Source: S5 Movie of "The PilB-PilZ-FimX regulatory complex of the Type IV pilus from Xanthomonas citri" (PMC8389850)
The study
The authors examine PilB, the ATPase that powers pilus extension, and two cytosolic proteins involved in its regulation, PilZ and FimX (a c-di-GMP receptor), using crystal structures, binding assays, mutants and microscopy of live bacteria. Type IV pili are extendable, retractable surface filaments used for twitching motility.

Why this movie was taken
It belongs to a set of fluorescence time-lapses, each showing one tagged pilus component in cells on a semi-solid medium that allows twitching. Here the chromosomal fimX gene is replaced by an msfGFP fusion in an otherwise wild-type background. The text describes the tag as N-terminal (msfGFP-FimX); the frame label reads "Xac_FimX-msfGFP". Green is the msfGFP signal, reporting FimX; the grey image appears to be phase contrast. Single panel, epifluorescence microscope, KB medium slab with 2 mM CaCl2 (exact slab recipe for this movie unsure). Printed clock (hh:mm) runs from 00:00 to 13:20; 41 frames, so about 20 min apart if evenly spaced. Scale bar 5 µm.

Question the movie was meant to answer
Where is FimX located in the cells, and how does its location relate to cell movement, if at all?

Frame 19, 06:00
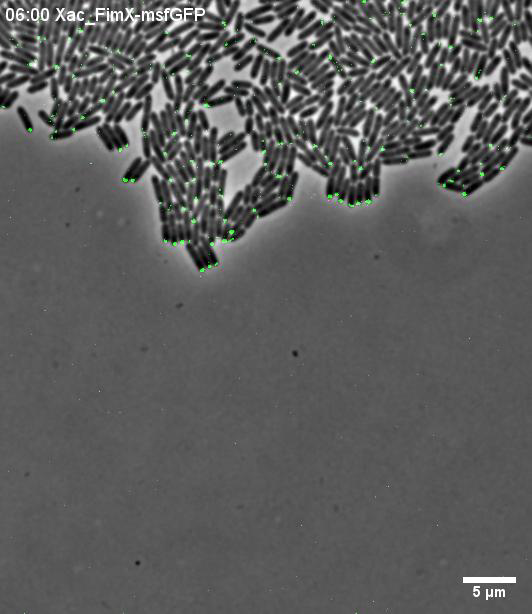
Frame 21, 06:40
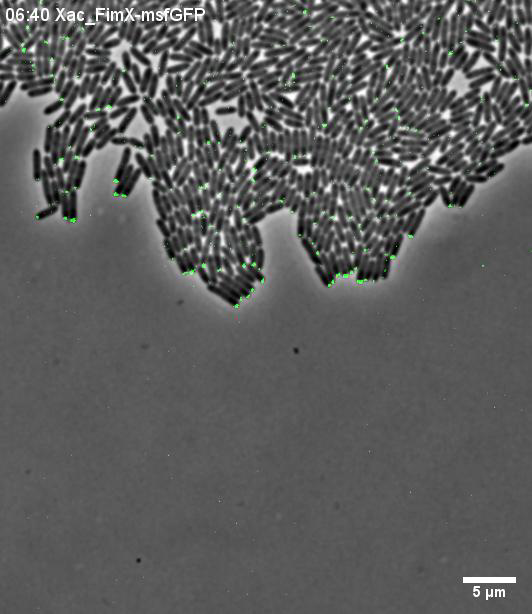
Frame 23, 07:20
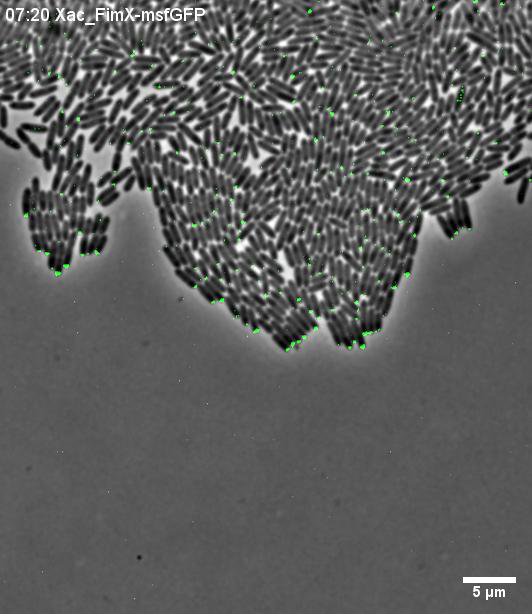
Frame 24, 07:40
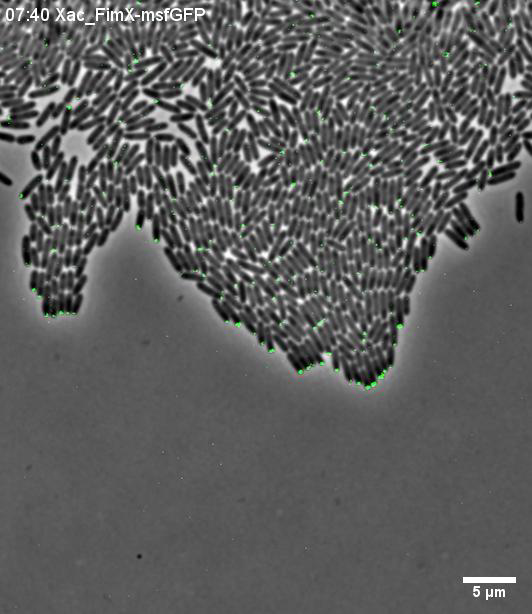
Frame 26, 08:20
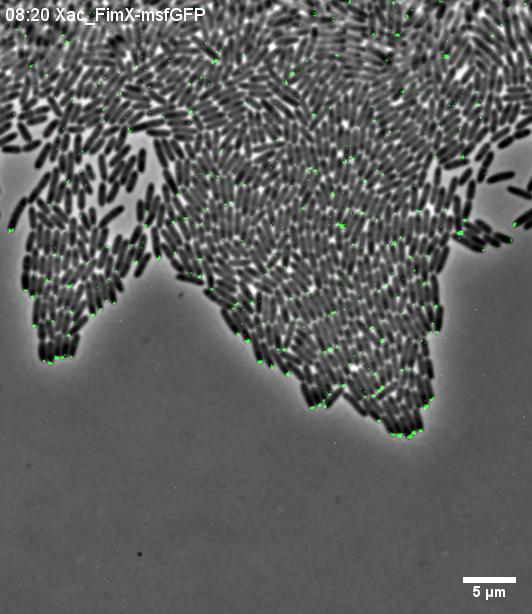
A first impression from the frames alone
Neighbouring fronts repeatedly swerve toward each other across open medium and fuse. Seen: on four occasions one or both fronts bend toward a neighbour while micrometres of bare medium still separate them. One of the early pair bends into the other by 06:00. The first finger travels obliquely to the second by 07:20. The fan and blunt pack converge by 12:00. The lobe and projection curve together from 12:40 to 13:20. FimX-bearing poles usually face the new heading. Inference: this may be more than chance meeting. Pili could reach and pull on neighbouring cells, or a shared wetting film, secreted matrix or gradient could steer the fronts. Counterexample: the second finger veered away from the first at 08:20-09:40, although a neighbour outside the view could have attracted it. Growth filling the bays is a simpler alternative, but it does not readily explain oblique travel along the rods.

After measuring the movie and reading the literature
Bacterial fingers merge; no steering together was detected
Fingers of twitching Xanthomonas at a colony edge sometimes bend into one another, but in three movies their tips moved toward the nearest neighbour in 79 steps and away from it in 72, so no attraction at a distance was detected, although a weak one is not excluded.

The test that would settle attraction, a pilus-minus or inert target beside a finger, cannot be run on these movies. What can be asked is whether fingertips head for their neighbours more than chance allows; that came out without a detectable bias.

At the edge of a Xanthomonas citri colony, cells travel in aligned packs that push out as fingers. The first reader saw neighbouring fingers swerve together and fuse four times. Both fronts turned toward each other in 2 of the 4, and fusion is seen in 3. In the first, two fingers moved 1.0 and 1.5 µm toward each other across about 4 µm of medium and joined. In the second, one finger approached while the other drifted away from it. In the third, the oblique pack set off left while its left gap was 17-18 µm and its right gap only 2-6 µm, so it was leaving the nearest front at that level. In the fourth, the tips curve together but have not met at the end.

Picking out meetings afterwards favours attraction, so I measured all tracked tips in this movie and the PilZ and PilB fronts. Of 178 steps with a clearly nearer neighbour, 79 went toward it and 72 away; the mean was -0.025 µm per 20 minutes (interval -0.23 to +0.17), against 1.3-1.6 µm forward. This movie leaned away (16 v 26); the other two leaned toward (23 v 17, 40 v 29), none significantly. Turns averaged 4 degrees toward the neighbour, with an interval from -4 to +13, so a modest swerve is not excluded.

Tip tracking loses the last step before a merge. A flank test that keeps merges found a small excess on the near side, +0.132 ± 0.044 µm per 20 minutes in 1-2 µm gaps and +0.118 ± 0.056 per 40 minutes over 1-8 µm. This goes against my reading; it could be short-range contact, or the neighbour growing into the window.

My inference is that packs travel along their rod axis with sideways wandering and widen by growth, so crowded fingers meet. This rests on three fronts of pilus-competent strains and claims no more.

The paper shows leading-pole foci and rough wild-type edges; I found no mention of converging fronts. Merging of neighbouring pilus-driven rafts is already described in Myxococcus xanthus (PMC4881031). The fusion is an ordinary case in another species; steering is not supported.

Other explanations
Pili pulling on neighbours across bare medium, about 10%. For: near-flank excess in 1-2 µm gaps (+0.132 ± 0.044 µm at 20 min, n 80; +0.080 ± 0.037 at 40 min, n 71). Against: pooled tip bias -0.12 ± 0.13 µm at 2-4 µm and -0.09 ± 0.17 at 4-8 µm, though S6 alone at 2-4 µm is +0.24 ± 0.13. Pili were not imaged.
Shared wetting film or capillary pull, about 7%. Would be strongest at short range, so the same excess fits. No film was imaged; the bright phase halo is optical.
Matrix or gradient steering over several µm, about 5%. Predicts turning toward neighbours; none shown, but the turn interval reaches +13 degrees.
Growth alone: widens walls but does not explain oblique travel of packs in events 1-3; movement along the rod axis is needed too.
Drift or splicing artefact: rejected for the contacts, since the relative motion of fronts does not depend on drift; absolute headings in early frames are less certain.

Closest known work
PMC4881031 (passages opened) is nearest: Myxococcus cells moving by type IV pili only; 'Neighbouring rafts were observed to merge together', forming a reticulum at the leading edge. Same: pilus-driven packs merging at a front. Differs: species, interstitial assay. Left as new: only the X. citri example and the step-by-step test against neighbour position, which found no bias.
PMC5253354 (passages opened): Pseudomonas leading rafts and interconnected trails guided by furrows. Same: rafts at the front. Differs: guidance by substrate, not by neighbours.
PMC11868832 (passages opened): rough, interdigitated wild-type P. aeruginosa edges, smooth in pilus mutants; touch-turn after contact. Differs: no fronts steering before contact in the passages read.
PMC4565587 (not opened; abstract opening in search): pilus-driven clustering of Neisseria gonorrhoeae into microcolonies.

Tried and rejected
First drift and segmentation run gave no output; replaced in a check. Frames where segmentation failed were excluded (main 38; S6 21, 41, 43; S7 26, 30, 36). The flank test was first run with a closing step that bridges gaps under about 1 µm (+0.050 ± 0.048 at 20 min, +0.042 ± 0.045 at 40 min, n 216), then without it (+0.108 ± 0.060, n 147; +0.118 ± 0.056, n 136, gaps 1-8 µm): the excess grew and remains unexplained. Gap classes are not corrected for multiple looks and flank errors are not clustered by track. Adjacent tips in S5 on average separated (+0.41 ± 0.21 µm per step, n 58), while S6 pairs 5.7-10.4 µm apart leaned toward closing (-0.31 ± 0.25, n 28). Searches on capillary attraction and on Xanthomonas or Xylella fronts found no closer case.

